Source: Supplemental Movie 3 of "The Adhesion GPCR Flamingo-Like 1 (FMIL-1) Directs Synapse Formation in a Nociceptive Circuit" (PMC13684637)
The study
The authors look for genes that control synapses between PVD, a nociceptive neuron born in larval life, and its partner interneurons PVC and AVA in the ventral nerve cord. They test FMIL-1, an adhesion GPCR, using mutants, fluorescent synapse markers and live imaging.

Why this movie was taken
It is part of a time-lapse comparison of control and fmil-1(ok2115) larvae; this one is the fmil-1 mutant. The single panel shows myristoylated mCherry (membrane marker, shown in orange), expressed from the ser2prom3 promoter to label PVD. Companion movies show the control and the presynaptic vesicle marker GFP::RAB-3. Larvae were mounted immobilised at about 34-36 h after egg laying. Spinning disk confocal, 40x, maximum Z projection, one frame every 3 min for 8 h (161 frames); playback 7 frames/s. No scale bar or clock is visible in the supplied frames. The paper notes punctate gut autofluorescence in other images; the other bright cells here are not identified.

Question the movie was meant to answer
How does the labelled PVD neuron, including its processes, change over the recording in a larva lacking fmil-1?

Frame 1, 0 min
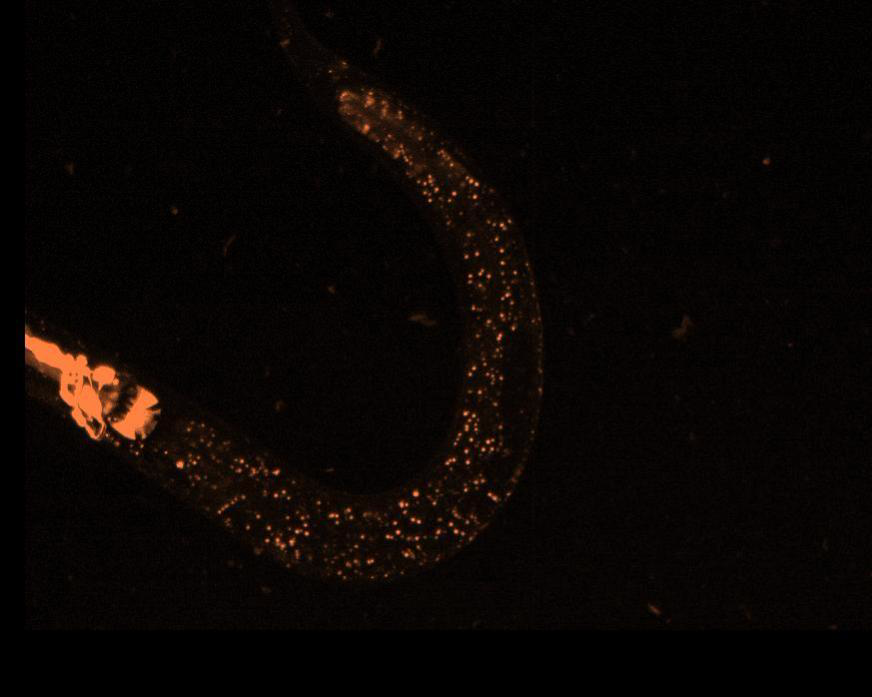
PVD is a pair of nociceptive neurons, one on each side of the body, born after hatching during the second larval stage. From other work, each cell body sits laterally in the posterior half. It sends primary dendrites forward and backward, which later branch into menorah-like arbors beneath the skin. A single axon drops to the ventral nerve cord, turns toward the head and makes synapses onto PVC and AVA, the interneurons that drive forward and backward escape. FMIL-1, an adhesion GPCR on the cell surface, could help this contact form or persist. Its absence here tests whether PVD and its processes still develop, with membrane-bound mCherry reporting neuron shape rather than synapses.

At the start, PVD has no recognisable cell body, dendrite or axon in this mutant. At this age it may be only just born or still expressing too little reporter, so this is not yet evidence of a defect. Puncta fill the trunk from behind the pharynx toward the tapering tail, as expected of autofluorescent gut granules, and could hide faint processes. The intense head signal has two parts, neither of them PVD: cells and processes around the pharynx, some probably neurons in which this promoter is also active, and behind them a rounded block with radial stripes that looks like the muscular terminal bulb of the pharynx.

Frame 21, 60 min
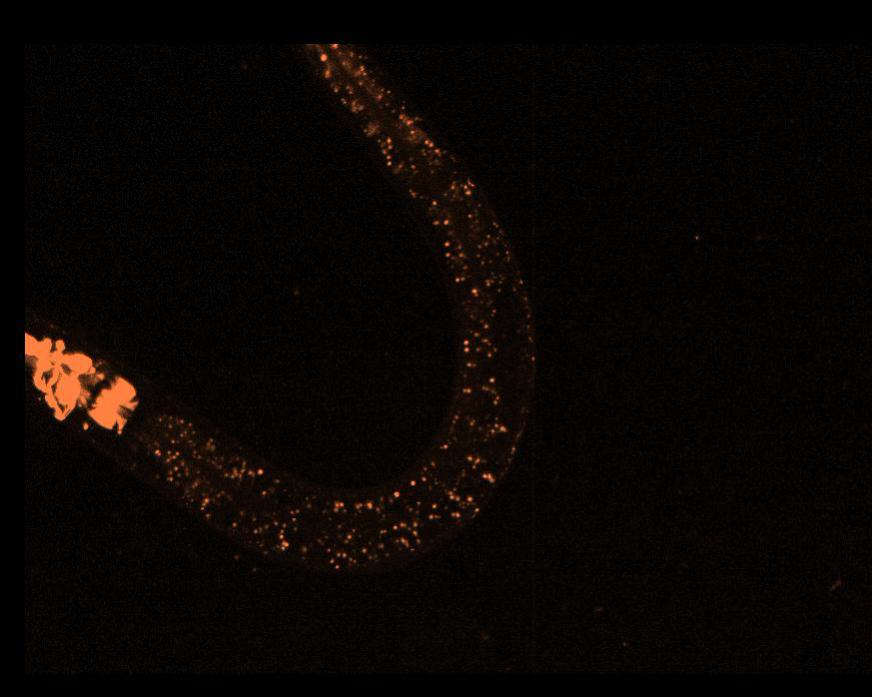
PVD has still not become recognisable after an hour. No cell body or continuous process stands out from the gut granules in the posterior trunk, where PVD should lie. The neuron may not yet have been born, or it may have too little myristoylated mCherry in its membrane to show. A fluorescent protein must be made, folded and matured before it reports a new cell, so the signal probably trails birth and first outgrowth. The head cells stay intensely labelled throughout, so the reporter itself is clearly detectable in this animal. The mutant therefore still shows neither normal nor failed PVD outgrowth.

The gut granules keep their general distribution and shift only modestly, as expected if the intestine moves with a slightly shifting body. A faint, partly dotted line follows the outer curve of the body, but it was already there at the start and could be body-wall or cuticle signal, so I would not call it an axon. The tail tip has drifted out of view, but the region expected to hold the PVD cell body remains visible.

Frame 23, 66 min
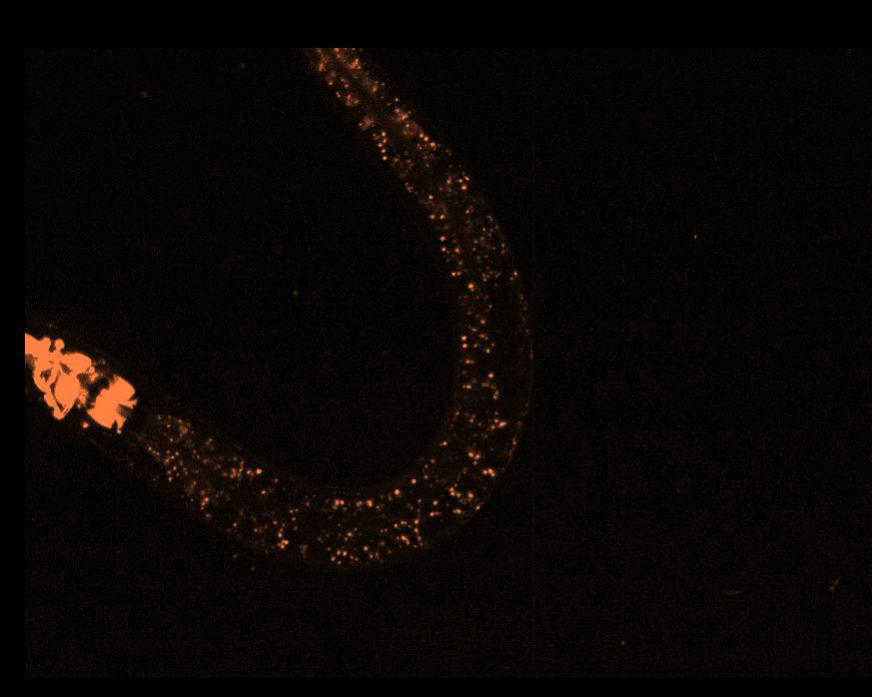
PVD still has no recognisable cell body, dendrite or axon in this mutant. Six minutes is short compared with the time a newborn neuron needs to make and mature enough mCherry to be seen, so the lack of change says nothing yet for or against an outgrowth defect.

What moves is the intestine. In the posterior half its granules shift slightly toward the inner side of the bend, leaving a wider granule-poor strip beside the outer body wall, while the head cells and the granules just behind the pharynx largely hold their places. Such a local shift probably reflects a weak body-wall muscle contraction or a slight roll of the immobilised larva, rather than granule transport inside gut cells. The faint line along the outer curve has not lengthened or brightened, which gives no support for reading it as a growing axon.

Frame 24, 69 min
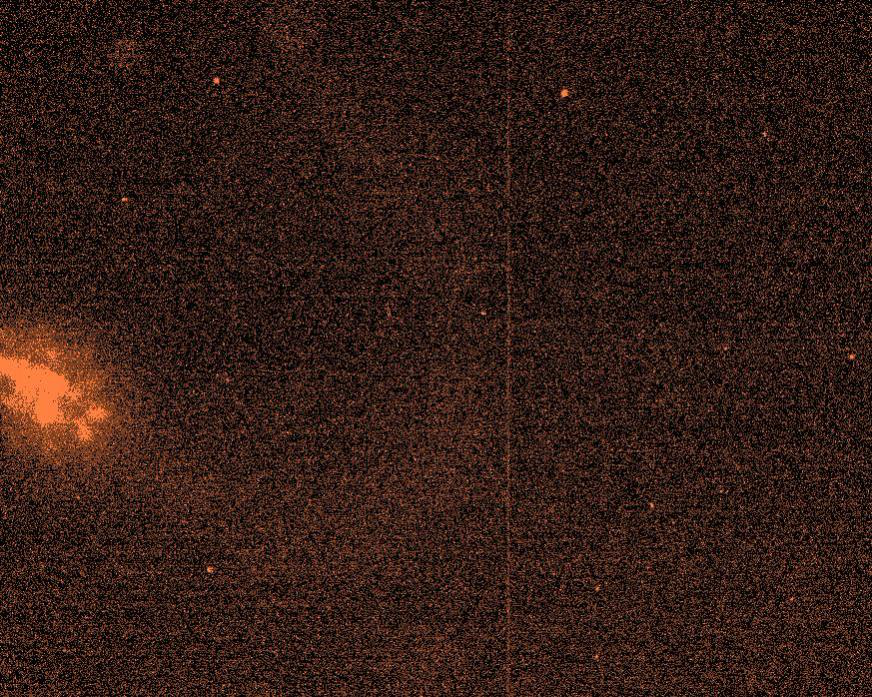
Nothing in this interval can be read as a change in PVD or the intestine, because the larva has gone out of focus where it lies. The gut granules vanish along the whole trunk at once and the labelled head cells blur into a diffuse glow, while background noise, stretched by the display, rises to fill the field. A very faint haze still follows the trunk's curve, so the animal has not crawled away. Gut cells would not plausibly clear all their granules in three minutes, and the reporter is not lost, since the head cells still shine in nearly the same place. A focus drift, or the body lifting or sinking in its mount, is more likely, though one frame cannot separate these.

The few sharp dots that remain are scattered without following the body, so they should not be taken for PVD or its synapses. PVD's absence here is uninformative about fmil-1; its state has to be judged when focus returns.

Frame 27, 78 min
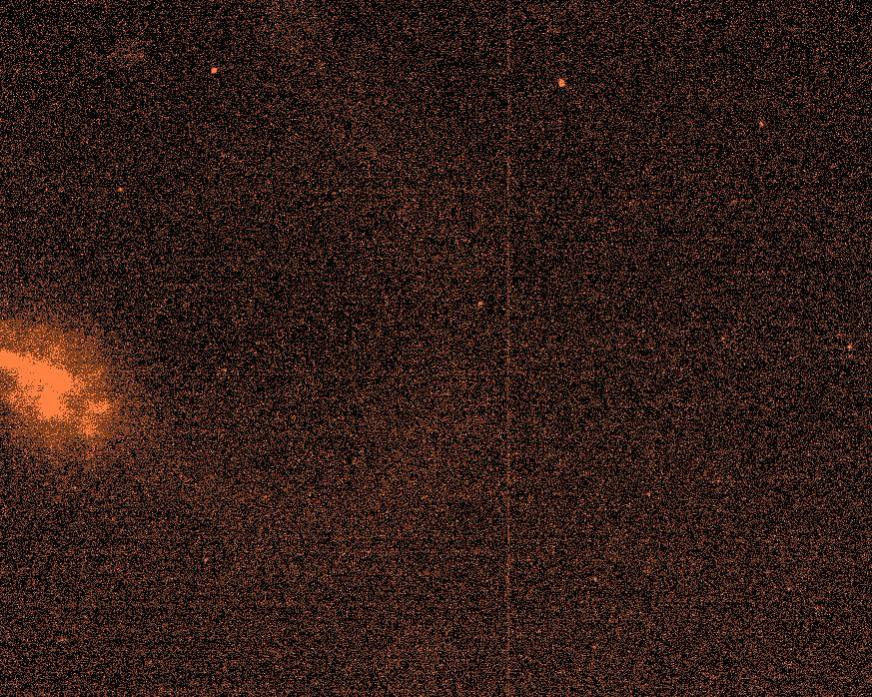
PVD still cannot be assessed in this mutant, because the larva stays out of focus through all nine minutes. The labelled head cells keep their reporter signal and general arrangement, blurred as before, and the faint haze of the trunk keeps its curve. Neither the gut granules nor any PVD cell body or process comes back into view. PVD could be emerging now without our seeing it, so this gap must not be counted as delayed or failed outgrowth in the absence of FMIL-1.

The scattered dots drift together, keeping their spacing, and several fade. That supports the earlier reading that they are not synapses or granules, and they probably sit on the glass or mounting pad. The blurred head appears to shift the same way by about half as much, so part of this motion is probably sample drift, though the blur makes its position uncertain. The steady head signal gives no sign of acute reporter loss, but says little about the animal's health or developmental progress.

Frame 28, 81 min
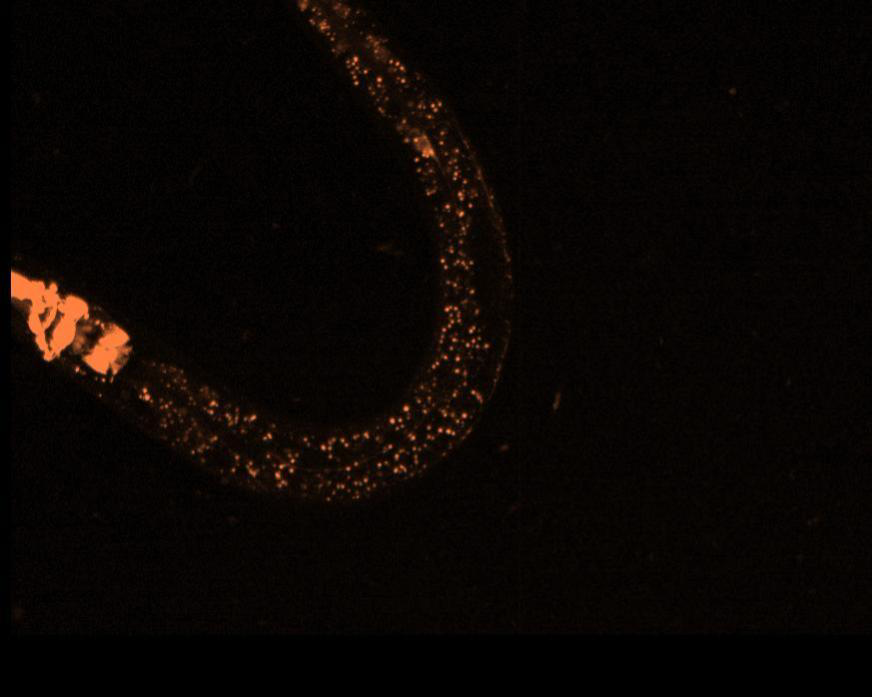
The larva is back in the focused volume with its anatomy intact, so the gap reflected lost focus rather than a change in its tissues. Granules again fill the intestine from behind the pharynx toward the tail, and the head cells are sharply outlined, still carrying abundant reporter. Their return together within one interval rules out the gut having cleared its granules.

The posterior trunk now holds a candidate for PVD: a soft, elongated patch, larger than a granule, on the inner side of the bend, with a faint extension toward mid-body. A newly labelled cell body starting to fill its membrane with mCherry could look like this, but so could clustered granules or another cell. A thin, faint line also runs between the granules in mid-body; it could be an early process or a gut boundary. Neither can be dated, because any appearance could have happened during the gap, and persistence and brightening will be the test. The line along the outer curve remains unassigned.

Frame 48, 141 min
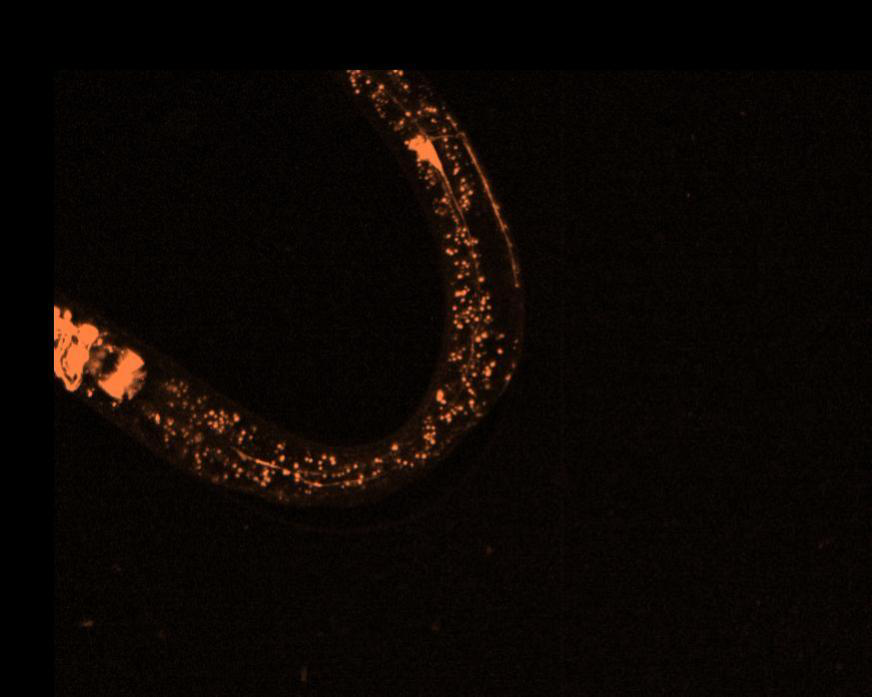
PVD is now clearly recognisable in this mutant. The soft patch in the posterior trunk persisted, brightened and became a compact cell body by about 111 min, as expected of a young neuron filling its membrane with newly made mCherry. A primary dendrite runs from it toward the head, lost in places among the gut granules and clear again in the front half of the trunk. Its visible front end lies closer to the pharynx by the end, so it is probably still growing, although filling of an existing process could look similar. A fainter process points tailward.

A thin link joins the cell body to the line on the outer curve from about 99 min. From there the line runs headward and becomes smooth, which is the course of a PVD axon in the ventral cord; only dots continue beyond it. Its signal roughly doubles relative to the gut granules, yet it ends at about the same place from 99 to 141 min. The axon therefore seems to fill with membrane reporter after reaching this extent, rather than lengthening in view. PVD can form and polarise without FMIL-1. I see no clear menorahs, and the membrane marker cannot report synapses.

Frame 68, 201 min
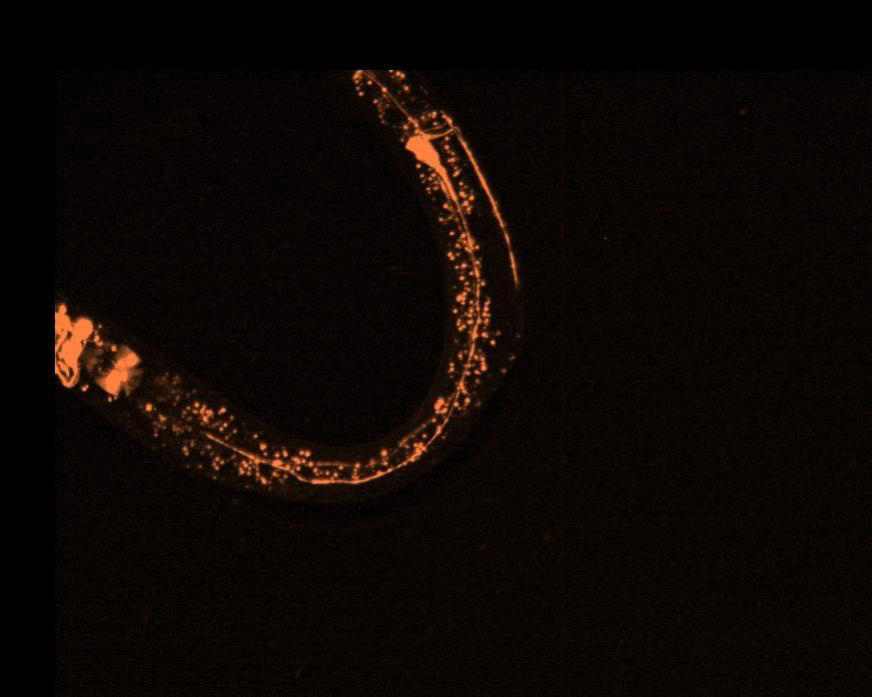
PVD is now filling out a shape it has largely laid down. The headward dendrite advances a little further toward the pharynx in roughly the first ten minutes, then its visible front end holds its place relative to the head. It has probably paused or finished extending, although a tip too thin or too deep to see would look the same. Behind it the shaft brightens into a nearly continuous line from the cell body, and the tailward dendrite becomes distinct, consistent with more myristoylated mCherry reaching the membrane.

The axon brightens further against the gut granules until about 185 min and looks smoother, but its headward end stays put, so growth there has stopped or is too slow to see. Its link to the cell body is stronger, and a second strand beside it can now be made out. Without FMIL-1 the axon therefore keeps its path through this hour.

Late on, short side spurs near the anterior dendrite could be early secondary branches, but granules overlap them. A faint parallel line in mid-body could be the opposite PVD's dendrite or a gut boundary. In the head, the pharyngeal bulb dims while the neurons ahead of it stay intense. Bleaching, turnover of its label or a change in focus could explain this; the rest of the reporter is not failing.

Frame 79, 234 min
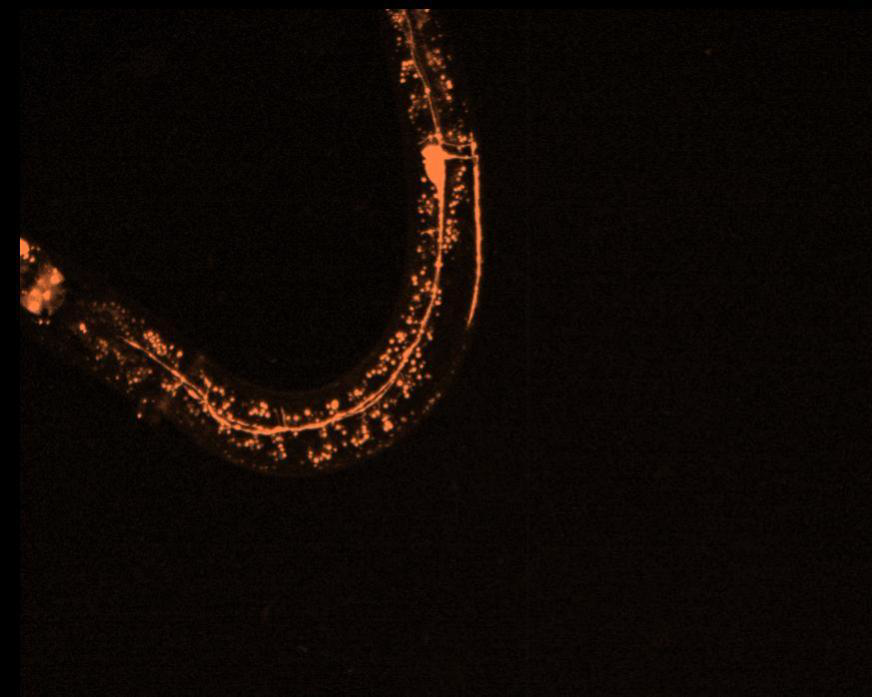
PVD's main layout holds in this mutant, and the large change is the larva moving. Little shifts until about 222 min. By 225 min the tail has bent sharply, and by 234 min it has straightened again, so the body-wall muscles are still active despite immobilisation. Dendrite and axon bend with the body without breaking.

The trunk probably also rolled. The faint line that ran beside the headward dendrite in mid-body now nearly merges with it, while gut granules appear on both sides. Such a shift fits processes at different depths and favours the opposite PVD's dendrite over a gut boundary, without proving it.

The axon does not brighten relative to the gut granules, so it has probably stopped filling with reporter, and its headward end shows no advance beyond what posture could explain. The two strands between the cell body region and the cord now stand apart and meet the cord at separate points; one may be the axon of the other PVD. Short spurs, nearly perpendicular to the dendrite and clearest at the end, strengthen the case for early secondary branches, and one near the front points toward the cord from 225 min. The roll may simply have exposed them.

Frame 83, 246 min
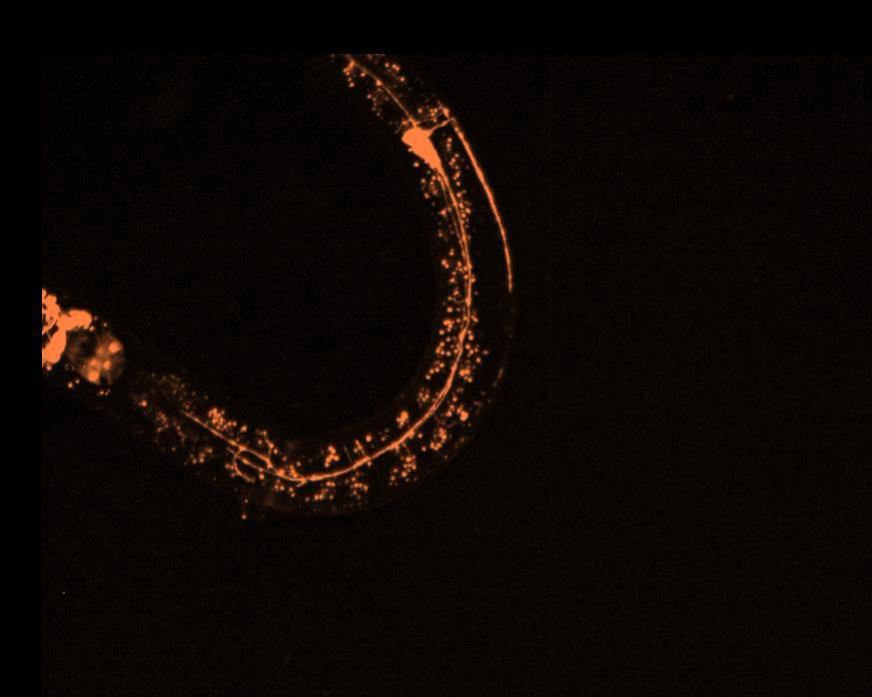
PVD probably extends side branches near the front of its headward dendrite while the anterior trunk moves. Head cells and nearby granules streak at 237 min, so the larva moved during that exposure. The short cord-facing spur seen at 234 min is clearly longer by 240 min and curls back by 246 min, and on the opposite side a thin, bent process becomes clear. Mid-body spurs keep their form meanwhile, so growth is a good explanation, although a roll could have exposed branches that were already there.

A second strand also separates from the dendrite here, and together with the curled branch it outlines a loop. This strand appears within minutes and runs parallel to the shaft, so it is probably a process at another depth, perhaps the opposite PVD's dendrite. The persisting mid-body spurs make early dendritic branching likely without FMIL-1, though not yet full menorahs.

The dendrite's front keeps its distance from the pharynx and the axon does not lengthen measurably. The two links to the cord lie closer together again. The pharyngeal bulb keeps dimming relative to the gut granules, while the neurons ahead of it stay bright.

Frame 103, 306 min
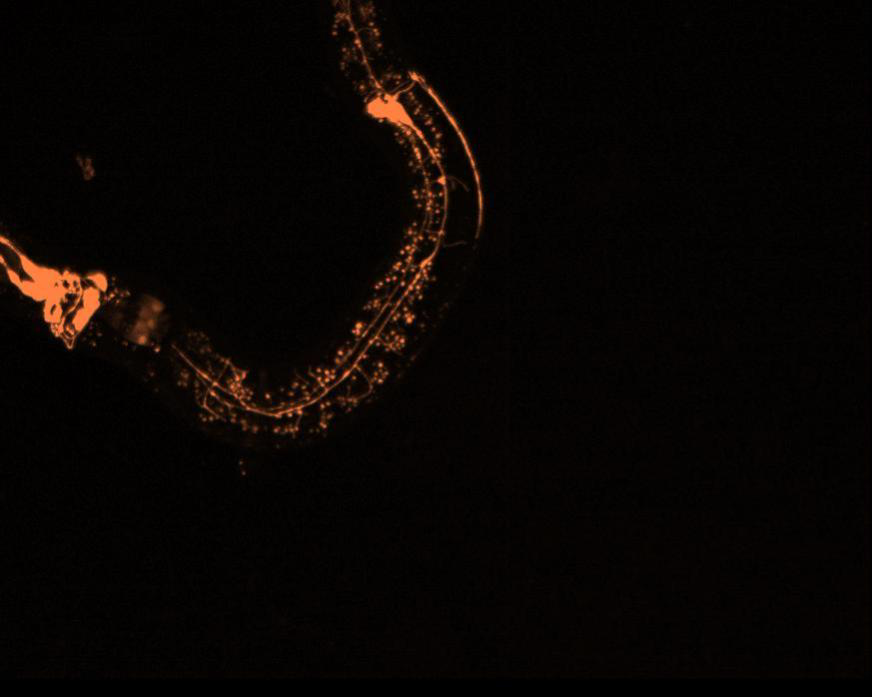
PVD is now branching actively in this mutant. Across the wide gap between dendrite and cord, a thin side process is visible by about 252 min, and a second, farther forward, starts by about 264 min. Both lengthen and are clear well before 285 min. By 306 min both leave the dendrite near thickened points and run toward the axon side, as expected of secondary dendrites growing toward the ventral body wall. In other work, actin-rich swellings form on PVD dendrites just before branches emerge [PMC8290545]. Persistence through changes in posture argues against a mere shift in view.

Near the front, the side process bends into an angular, stepped shape that may include early higher-order branches. The hooked branch opposite persists. The dendrite's visible front gains on the pharynx and passes the first gut granules; its reach from the cell body toward the pharyngeal bulb rises from roughly 88% to 95%, so the earlier halt was probably a pause, although head movement adds uncertainty.

At 258 min the head swings into full view. Paired labelled processes run from cells around the pharynx to the nose, as expected of sensory dendrites; OLL is likely, since a ser-2 promoter labels OLL as well as PVD [PMC8099987]. Gut granules and PVD look dimmer together as this bright head enters, so that is display scaling, not reporter loss.

The axon keeps its path but does not measurably lengthen. Dendritic growth can proceed without FMIL-1. The strands separating in mid-body probably reflect another roll.

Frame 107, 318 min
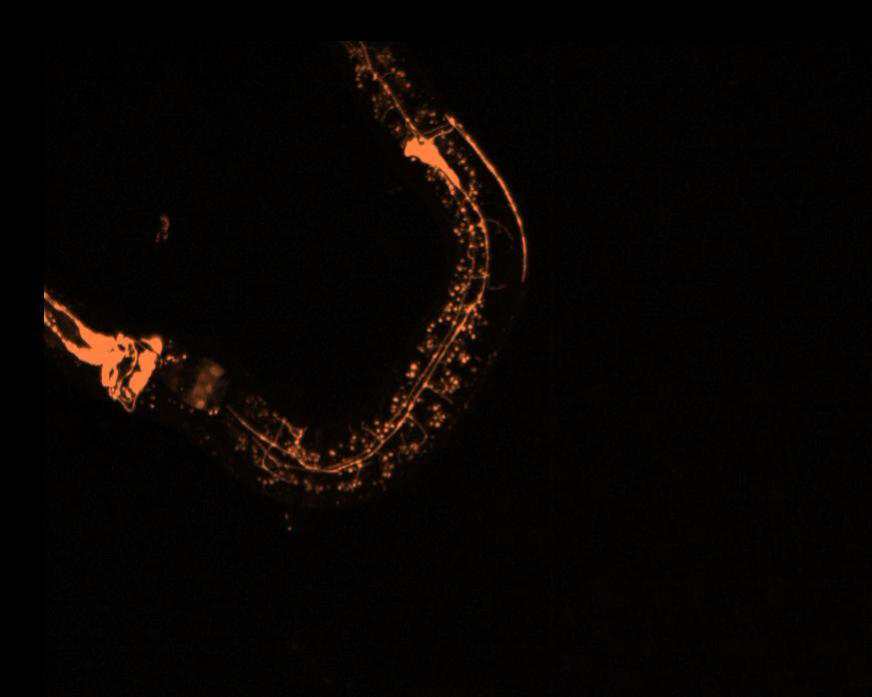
PVD consolidates its new branches in this mutant over these 12 minutes and adds little clear length. Near the front, the stepped side process keeps its angular, forked outline from frame to frame and stands out better from the gut granules. This supports early higher-order branching, which in other work begins when secondary dendrites turn and fork beneath the skin. The hooked branch opposite also persists. The two thin processes facing the cord remain but do not visibly reach it. The thickening at the base of the posterior one of this pair's neighbour, nearer the cell body, looks less prominent by the end, perhaps as membrane spreads out or the view changes.

The dendrite's front keeps nearly the same distance from the pharynx, so the recent advance has slowed or was partly posture. The axon retains its course and endpoint, with no measurable growth or retraction. The mid-body strands draw closer again, probably through slight rolling; the final displacement shifts the whole field and is not crawling.

